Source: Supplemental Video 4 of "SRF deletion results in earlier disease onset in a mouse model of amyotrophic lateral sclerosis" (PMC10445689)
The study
The authors ask what the activity-regulated transcription factor SRF does in amyotrophic lateral sclerosis (ALS), using mice and cultured cells, including whether it affects autophagy and protein aggregates.

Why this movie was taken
It is part of a live-imaging test in HEK293 cells expressing Poly-GA, an aggregating protein linked to C9orf72 ALS. These cells also express SRF-VP16, a constitutively active SRF; a companion movie shows the control SRF-VP16ΔMADS, which lacks the DNA-binding MADS box. Green is GFP-tagged Poly-GA, red is Lysotracker Deep Red (lysosomes), and yellow is where they overlap. The grey image appears to be the label-free holotomography channel of the Nanolive 3D Explorer microscope. Single panel, 60× magnification, maximum-intensity z-projection, one frame every 2 min for 1.5 h (46 frames). No clock or scale bar is visible in the frames supplied. The file carries no descriptive caption; the condition is taken from the video number cited in the text.

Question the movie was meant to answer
How do the size of the Poly-GA aggregates and their position relative to lysosomes behave over time in cells with active SRF?

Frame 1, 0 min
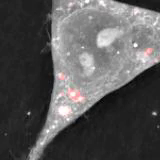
This HEK293 cell is making Poly-GA, a sticky dipeptide-repeat protein that in C9orf72 ALS arises from translation of the expanded repeat and packs into fibrillar aggregates. In HEK293 cells these aggregates resist detergent and carry p62 (PMC4159571), an adaptor that can hand cargo to autophagosomes, which fuse with acidic, hydrolase-filled lysosomes. SRF-VP16 keeps SRF target genes switched on without an upstream signal; the movie asks whether, in that state, aggregates shrink or associate with lysosomes.

At the start the cell is well spread, with an intact nucleus, two dense nucleoli and a tapering process, so it shows no overt sign of dying. Lysotracker, which accumulates in acidic compartments, marks a few large lysosomes or late endosomes, mostly clustered between the nucleus and the base of the process, with others on the opposite side. Poly-GA-GFP barely registers: the faint tint beside this cluster is no stronger than image compression could produce, and there is no large inclusion. The pale core inside the cluster shows no added GFP signal, so it is more likely dense material seen in the label-free channel than Poly-GA in a lysosome. Unlabelled dense granules along the process are probably lipid droplets or other vesicles. One frame cannot show whether Poly-GA is being degraded, or what SRF contributes without the control.

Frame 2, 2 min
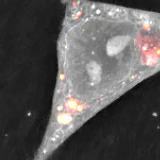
The cell's acidic compartments now carry Poly-GA signal as well as Lysotracker. The large bodies between nucleus and process, mostly Lysotracker-positive before, now show overlap, as does a small vesicle near the cell margin. This makes Poly-GA in or against lysosomes likelier than dense material alone, and my "sparse" Poly-GA at 0 min was probably an underestimate. Lysosomal delivery usually proceeds vesicle by vesicle, so near-simultaneous overlap in separate bodies within 2 min more likely reflects a change in fluorescence focus or signal than a wave of autophagosome fusion. The same caution applies to the broad Lysotracker-rich region that appeared on the far side of the nucleus.

The cell itself really moved: debris outside stayed put while the margin opposite the process drew inward and the nucleus, nucleoli and lysosome cluster shifted together. This is probably actomyosin-driven remodelling, with the organelles carried along. The large bodies did not clearly shrink, so degradation is not yet evident.

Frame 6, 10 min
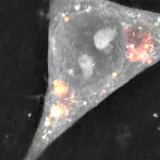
Poly-GA stays with the cell's acidic compartments while the whole cell shifts. Both large bodies at the base of the process keep their Poly-GA–Lysotracker overlap in every frame, so the association is stable, though projection cannot separate Poly-GA inside lysosomes from aggregates pressed against them. They jostle but remain distinct, and neither shrinks steadily. The Lysotracker haze bridging them at 6–8 min thins by 10 min, so it is not evidence of fusion.

Smaller carriers are more mobile: an overlap-positive vesicle in the process at 6 min is probably the one beside the lower body by 8 min, as in dynein-driven transport toward the cell centre, but 2-min sampling leaves its identity uncertain.

Against stationary debris, one margin advances while the opposite one withdraws, carrying nucleus and lysosomes along, consistent with actomyosin-driven movement. The Lysotracker-rich region beyond the nucleus persists, so it is a real compartment or cluster, not the passing focus change I suspected.

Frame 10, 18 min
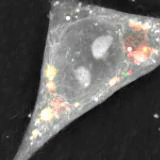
The cell is now rearranging its Poly-GA-bearing acidic compartments independently of its whole-body movement. Between 10 and 12 min one of the two large overlap-positive bodies at the process base left its partner and travelled up beside the nucleus, then stayed near there. The nucleus meanwhile drifted the opposite way, toward the process, so this is more likely microtubule motor transport than passive drag. Their pairing was therefore less stable than I suggested, though Poly-GA–Lysotracker overlap persists.

A smaller overlap-positive body appears between that traveller and the Lysotracker-rich cluster at 16 min, briefly bridged to both; fission, recruitment or stacking in projection could all explain it. The other large body stays bright without clear shrinkage, so degradation remains undemonstrated.

Overlap also gathers beside the far-side acidic cluster by 18 min, perhaps from vesicles travelling around the nucleus. Nearby, adjacent separate Poly-GA and Lysotracker spots could be an aggregate meeting a lysosome, or one vesicle moving between channel exposures.

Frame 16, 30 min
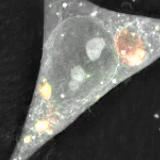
The cell is consolidating its Poly-GA-bearing acidic compartments. The body that had travelled beside the nucleus moved back toward the process, showing bidirectional motor transport. It lined up with the smaller overlap-positive body and Lysotracker cluster at 20–22 min, remained distinguishable from the smaller body at 24 min, then became one compact body by 26 min. Fusion or tight clustering is likely, but stacking in projection could look the same. Poly-GA overlap persists and neither this body nor the one at the process base clearly shrinks.

The far-side Lysotracker region now resolves as a rounded compartment with a low-density interior and dense, overlap-rich material along one side, probably a swollen endolysosome, though a ring of vesicles is possible. The separate Poly-GA and Lysotracker spots near it were gone by 20 min, so they are weak evidence of an aggregate meeting a lysosome.

Meanwhile one margin advanced over stationary debris and the opposite withdrew, leaving fine threads, probably retraction fibres; the nucleus followed.

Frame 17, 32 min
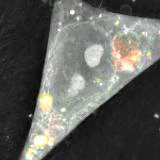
The cell is translocating toward its process, and its contents are not moving as one rigid unit. Against stationary debris, the margin beside the nucleus withdrew while the process widened. A dense particle that had been within the cell's outline is now outside it without having moved, so the edge passed over it. The nucleus and nucleoli shifted toward the process, the overlap-positive body beside the nucleus went somewhat farther, and the lower body and its small distal companion farthest. This gradient probably reflects cytoplasmic flow driven by actomyosin contraction, with motor transport possibly added.

The two large bodies therefore separated slightly, yet Poly-GA–Lysotracker overlap persists in both without clear shrinkage, and a diffuse Lysotracker-positive zone still lies between them. The far-side compartment now has a clearer rounded rim around Lysotracker-rich, dense contents, supporting a swollen endolysosome. Its overlap looks weaker, but one frame cannot distinguish Poly-GA loss from focus. Small overlap-positive spots now visible nearby could be arriving, departing or newly in focus.

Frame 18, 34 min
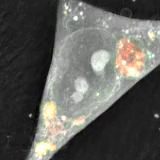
The cell keeps translocating, now with its contents moving more nearly together. Against stationary debris, the margin beside the nucleus withdraws and the opposite one advances, while nucleus, nucleoli, far-side compartment and the upper overlap-positive body shift by similar amounts. The gradient I described at 32 min has therefore not continued, and the gap between the two large bodies holds roughly steady. Both keep their Poly-GA–Lysotracker overlap; the upper one elongates toward the Lysotracker-positive zone, perhaps stretched by flow or joined by another vesicle, without clear shrinkage.

A Lysotracker-rich body with overlap on one side appears beneath the nucleus, close to where a rounded, unlabelled vesicle lay at 32 min. That vesicle acidifying or fusing with a lysosome would explain this, but so would an arriving lysosome or a focus change.

Lysotracker fills more of the far-side compartment and overlap spots reappear within it, so its weaker overlap at 32 min was more likely focus than Poly-GA loss. Nearby small Poly-GA-dominant spots lack obvious Lysotracker, possibly material outside acidic compartments.

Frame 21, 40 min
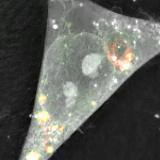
The cell redistributes its Poly-GA-bearing acidic compartments as it moves. The overlap-positive body beside the nucleus looks lobed at 36 min and compact at 38 min, then by 40 min appears as a larger body and a smaller one closer to the nucleus. Motors pulling apart clustered lysosomes would explain this, as would fission or one member moving out of projection overlap. This makes the 26 min merger look more like clustering than fusion, and means the smaller size is not evidence of degradation. The lower body moves outward along the process, leaving its companion behind, while the Lysotracker zone between the large bodies breaks into small spots.

The Lysotracker-rich body beneath the nucleus does not persist in place, favouring a passing lysosome over local acidification. The far-side compartment goes from filled to irregular to a crescent around a low-density interior; lysosomes clustered around a vacuole now seem as plausible as one swollen endolysosome.

The advancing margin reaches a stationary particle, while threads beyond the opposite margin are probably retraction fibres.

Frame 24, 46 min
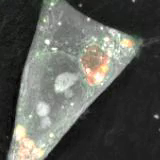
The cell is pulling its trailing side in while advancing the opposite margin, probably by actomyosin contraction with release of rear adhesions. Against stationary debris, nucleus, nucleoli and far-side compartment all shift with this movement, and the advancing margin passes over a particle that stays put. The trailing corner retracts into view, crowded with dense vesicles and leaving thin threads, probably retraction fibres. It brings in another large Poly-GA–Lysotracker body, previously outside the field, so the cell's Poly-GA load exceeds what we had followed. That body looks smaller by 46 min, but deformation, rearrangement or focus could explain this as well as degradation. At the other end the large lower body slides out along the process, is cut by the field edge at 42 min and is out of view by 44, so its absence is displacement, not clearance.

The smaller body split off at 40 min is no longer separate by 42 min, and the scattered acidic spots near the process base regroup into a broad, overlap-rich cluster by 44–46 min. Reversible clustering therefore fits better than fission. The far-side compartment regains Lysotracker around its interior and keeps its Poly-GA patch, so the earlier crescent did not signify lasting loss of acidic contents.

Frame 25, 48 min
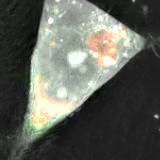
The cell abruptly reverses direction by pulling in the process it had been moving toward. Against stationary debris, the process collapses to a short taper with a faint strand behind it, and nucleus, nucleoli and far-side compartment move together away from it, much farther than in earlier intervals. The formerly trailing corner holds nearly still, so it probably remains anchored while adhesions at the process fail and actomyosin tension recoils. The process-side advance in my earlier notes was therefore not lasting polarity.

Recoil sweeps the acidic bodies at the process base into a broad cap of Poly-GA–Lysotracker overlap against the nucleus, with a Poly-GA-dominant fringe at the retracting tip. Part of this cap is material returning to view: the outer process and a large overlap-positive body had passed beyond the field, and the distinct body now at the tip may be that one. Diffuse Poly-GA signal across the cell, faint since about 24 min, also nearly doubles. Two minutes is too short for that much new aggregation or lysosomal delivery; re-entry plus crowding in a shorter, probably thicker cell fits better. The large body in the opposite corner is no longer distinct, but displacement or focus could explain that, so it does not demonstrate Poly-GA clearance.

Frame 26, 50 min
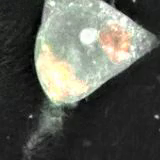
The cell continues its recoil: the process is gone, and the end it came from is now a smooth, outwardly bowed margin. A faint fibrous trail, probably retraction fibres and membrane left on the substrate, marks where it lay, and a particle there is now exposed. Losing the straight, taut sides fits adhesion failure there, followed by cortical tension rounding the freed end. The opposite corner, nearly still at 48 min, now advances past its earlier position, so the cell may be repolarising that way.

The movement compresses the cell: against stationary debris, the Poly-GA–Lysotracker cap travels farthest, the prominent nucleolus less and the far-side compartment least, so the distance between cap and far-side compartment shrinks by about a quarter in 2 min. The cap presses against the nucleus, which probably explains why the lower nucleolus is no longer distinct. The cap's stronger overlap and the loss of the Poly-GA-dominant fringe at the tip fit further crowding in a thicker cell, rather than new aggregation or lysosomal uptake. The far-side compartment keeps its Lysotracker and patchy overlap.

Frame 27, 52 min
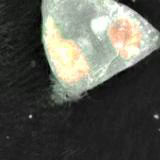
The cell keeps withdrawing from its former process, and its remaining attachments there give way. The fibrous trail is gone, with only a short ragged skirt left at the cell's end, while nearby debris has not moved. My reading of that trail as material left on the substrate was therefore probably wrong: most of it seems to have been still tethered and was reeled in, although some may have detached. The opposite corner keeps extending, supporting repolarisation that way.

The Poly-GA–Lysotracker cap again moves farther than the prominent nucleolus, and the far-side compartment least, so compression continues. The cap spreads along the cell margin without clear loss of overlap, so this is reshaping rather than clearance. The prominent nucleolus becomes less round, suggesting that the nucleus is being deformed. A pale patch shifting with it may be the obscured lower nucleolus. Thin strands now run from the retracting end toward the far-side compartment; they could be stretched mitochondria or tensed cytoskeletal bundles.

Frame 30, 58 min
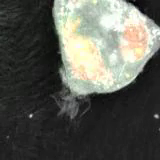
The cell is rounding up as its former process end is drawn further in. Against stationary debris, that end keeps withdrawing, and the taut edge running to the opposite corner bows outward, most clearly by 58 min. Lost anchorage under continued cortical tension would explain this. Early mitotic or stress rounding is possible, but dense nucleolar material persists. The tethers at the freed end change from straight threads at 54 min to loops at 56 and a frayed tuft at 58, so at least some are probably slack and waving. My 52 min inference that most had been reeled in was too firm.

The Poly-GA–Lysotracker cap again travels farther than the far-side compartment and spreads along the rounding margin, without lasting loss of overlap. The strand between them shortens, making a tensed bundle less likely. The far-side compartment stays Lysotracker-rich, with overlap more focal on one side by 58 min. New small overlap spots near the margins could be dispersing vesicles or a focus change; clearance remains undemonstrated.

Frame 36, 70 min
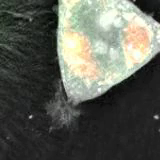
The cell stops rounding and re-spreads toward its former process. Against stationary debris, the bowed end becomes a pointed corner by 60 min, creeps outward until about 68, then stalls with straight, taut sides, as expected if new adhesions there resist cortical tension. The loose tethers meanwhile give way to a dense, radiating mat, probably fibres re-anchoring or new protrusions. The rounding at 58 min was therefore transient, arguing against mitotic entry, and repolarisation toward the opposite corner did not last.

The nucleus decompresses: two smaller nucleoli stand clear of the acidic cap from 60–62 min. The cap shrinks in outline by about a fifth, and its lower part looks more Lysotracker-dominant, but Poly-GA signal there holds steady while Lysotracker strengthens. Un-crowding of vesicles that had saturated the image probably explains this better than degradation, and the bright overlap focus at its upper end persists. The far-side compartment keeps Lysotracker above a concentrated overlap patch. A small overlap-positive vesicle between the two at 68 min is no longer distinct by 70, so its destination is unknown.

From 68 min a streaked, GFP-bearing haze brightens over the substrate beside the cell, strongest away from it; it is probably out-of-focus light from another Poly-GA cell beyond the field, though a thin advancing sheet is possible.

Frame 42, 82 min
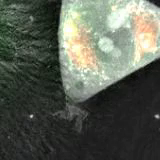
The cell flattens out again, and its crowded Poly-GA-bearing compartments come apart. The corner briefly blunts at 74 min, then straightens and holds its position while the nucleus and far-side compartment shift away from it. This widens the cytoplasm between them, and two smaller nucleoli, now lying against each other, are sharply resolved. The acidic cap broadens briefly at 72–74 min, then narrows. From 76 min the brightest overlap body draws away along the margin, leaving a Lysotracker-rich mass with its own overlap focus. Un-crowding and motor transport fit better than degradation; both bodies, and the far-side patch, retain Poly-GA.

The GFP-bearing haze outside more than doubles and spreads from the side away from the cell up to its margin, while GFP over the nucleus also rises. Some of the late Poly-GA signal within the cell is therefore probably stray light, and small intensity changes cannot be read as accumulation or clearance.

A round, low-density vacuole appears at the corner by 78 min, lies farther inside at 80, and is smaller and fainter by 82. It lacks obvious Lysotracker, so it is probably a macropinosome losing fluid, although focus could contribute. The looping, changing sheets at the corner now suggest active membrane ruffles, so my slack-tether reading was probably incomplete.

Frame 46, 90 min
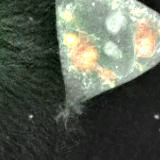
The cell's Poly-GA-bearing acidic compartments regroup while it stays spread, again pointing to reversible clustering. The brightest overlap body, which had drawn away along the margin by 82 min, moves back after 86 and sits compactly against the Lysotracker-rich mass at 90. The separation I described was therefore temporary. The mass rounds up around a stronger overlap focus and sends a Lysotracker-positive tail along the nuclear edge. By 90 this tail reaches a small overlap-positive body seen at the lower margin since 86. Motor-driven lysosome transport is likely, although stacking in projection could mimic contact.

The two smaller nucleoli, already in contact, overlap more by 88, more likely through nuclear rotation than coalescence. The vacuole is gone by 84, consistent with a shrinking macropinosome. The corner tapers while changing folds and threads beyond it suggest continued ruffling. The GFP-bearing haze outside remains, so the stronger focus may be partly stray light.

Over 90 min, Poly-GA repeatedly accompanied lysosomes, including the far-side compartment, without demonstrable clearance. Attributing this behaviour to active SRF requires the ΔMADS control.

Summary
Poly-GA forms poorly degradable aggregates that cells can route through autophagosomes into acidic lysosomes, which motors move and cluster. At 0 min this HEK293 cell showed Lysotracker bodies with no clearly detectable Poly-GA. Overlap appeared by 2 min, too abruptly to attribute confidently to delivery, and then persisted. From 10 to 46 min, overlap-positive bodies moved, grouped and separated while the cell translocated, probably by actomyosin contraction; one large body left the field along the process. A large far-side compartment stayed Lysotracker-rich with patchy Poly-GA. At 48–52 min the process collapsed, probably after its adhesions failed. Recoil swept the bodies into a cap against the nucleus, brought material back into the field and compressed the cell, so the larger overlap area probably reflects crowding and re-entry, not sudden aggregation. The cell rounded until 58 min, then re-spread without entering mitosis. As it flattened, the cap came apart (76–82 min) and partly regrouped by 90 min. Poly-GA was repeatedly redistributed, but its clearance was never demonstrated.

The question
The movie answers partly. For position, Poly-GA and Lysotracker remain closely associated from 2 to 90 min, including at 30, 46, 52 and 90 min, through large changes in cell shape. Projection cannot show whether aggregates lie inside lysosomes, against them, or above or below them. For size, there is no clear answer: bodies merge, separate and leave the field, and recoil at 48–52 min changes their projected area. Diffuse GFP in the cell nearly doubles at 48 min, and a GFP haze outside it grows from 68 min, probably from a neighbour beyond the field, so late overlap intensity is unreliable. I saw no sustained shrinkage. Two other movies of this study, whose conditions are not labelled here, each show compact inclusions that can be followed: one, overlapping Lysotracker, falls below detection by about the thirty-first frame, and another, mostly beside Lysotracker, loses nearly half its projected area. This cell has no comparable single inclusion. One cell cannot establish an SRF effect; that needs comparison with ΔMADS across many cells, using volumes rather than projections.

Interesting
1. Process collapse (48–52 min). Forced activity of the SRF co-regulator MRTF-A raises actin and adhesion proteins in melanoma cells (PMC5342149), so active SRF might alter contractility or anchorage. Partial loss of adhesion is enough to trigger actomyosin-driven rounding in interphase cells (PMC10165398). Collapse is clear; a link to SRF is speculative. Compare collapse frequency with ΔMADS, image paxillin and myosin, and inhibit ROCK.

2. Far-side compartment. A rounded, low-density region with only limited Lysotracker beside it at 0 min is Lysotracker-rich by 2 min and stays so. Lysotracker signal also grows with time in two other movies of the study, so dye loading or focus may explain this as well as acidification. It could be a swollen endolysosome, possibly stressed by Poly-GA, or lysosomes surrounding a vacuole. Confidence is moderate that it is acidic, low on its identity. Test with LAMP1, galectin-3 and correlative electron microscopy.

3. Persistent GFP with Lysotracker. Many GFP variants dim at lysosomal pH, although EGFP still emits weakly near pH 6 (PMC4207750), so lasting signal could mean surface attachment, incomplete acidification or protection within aggregates. At 90 min a compact, strongly Poly-GA-positive body beside a Lysotracker-rich mass hints at different states. Persistence is fairly certain; its cause is not. Use an acid-stable tandem tag, ratiometric pH imaging and bafilomycin, with z-sections.

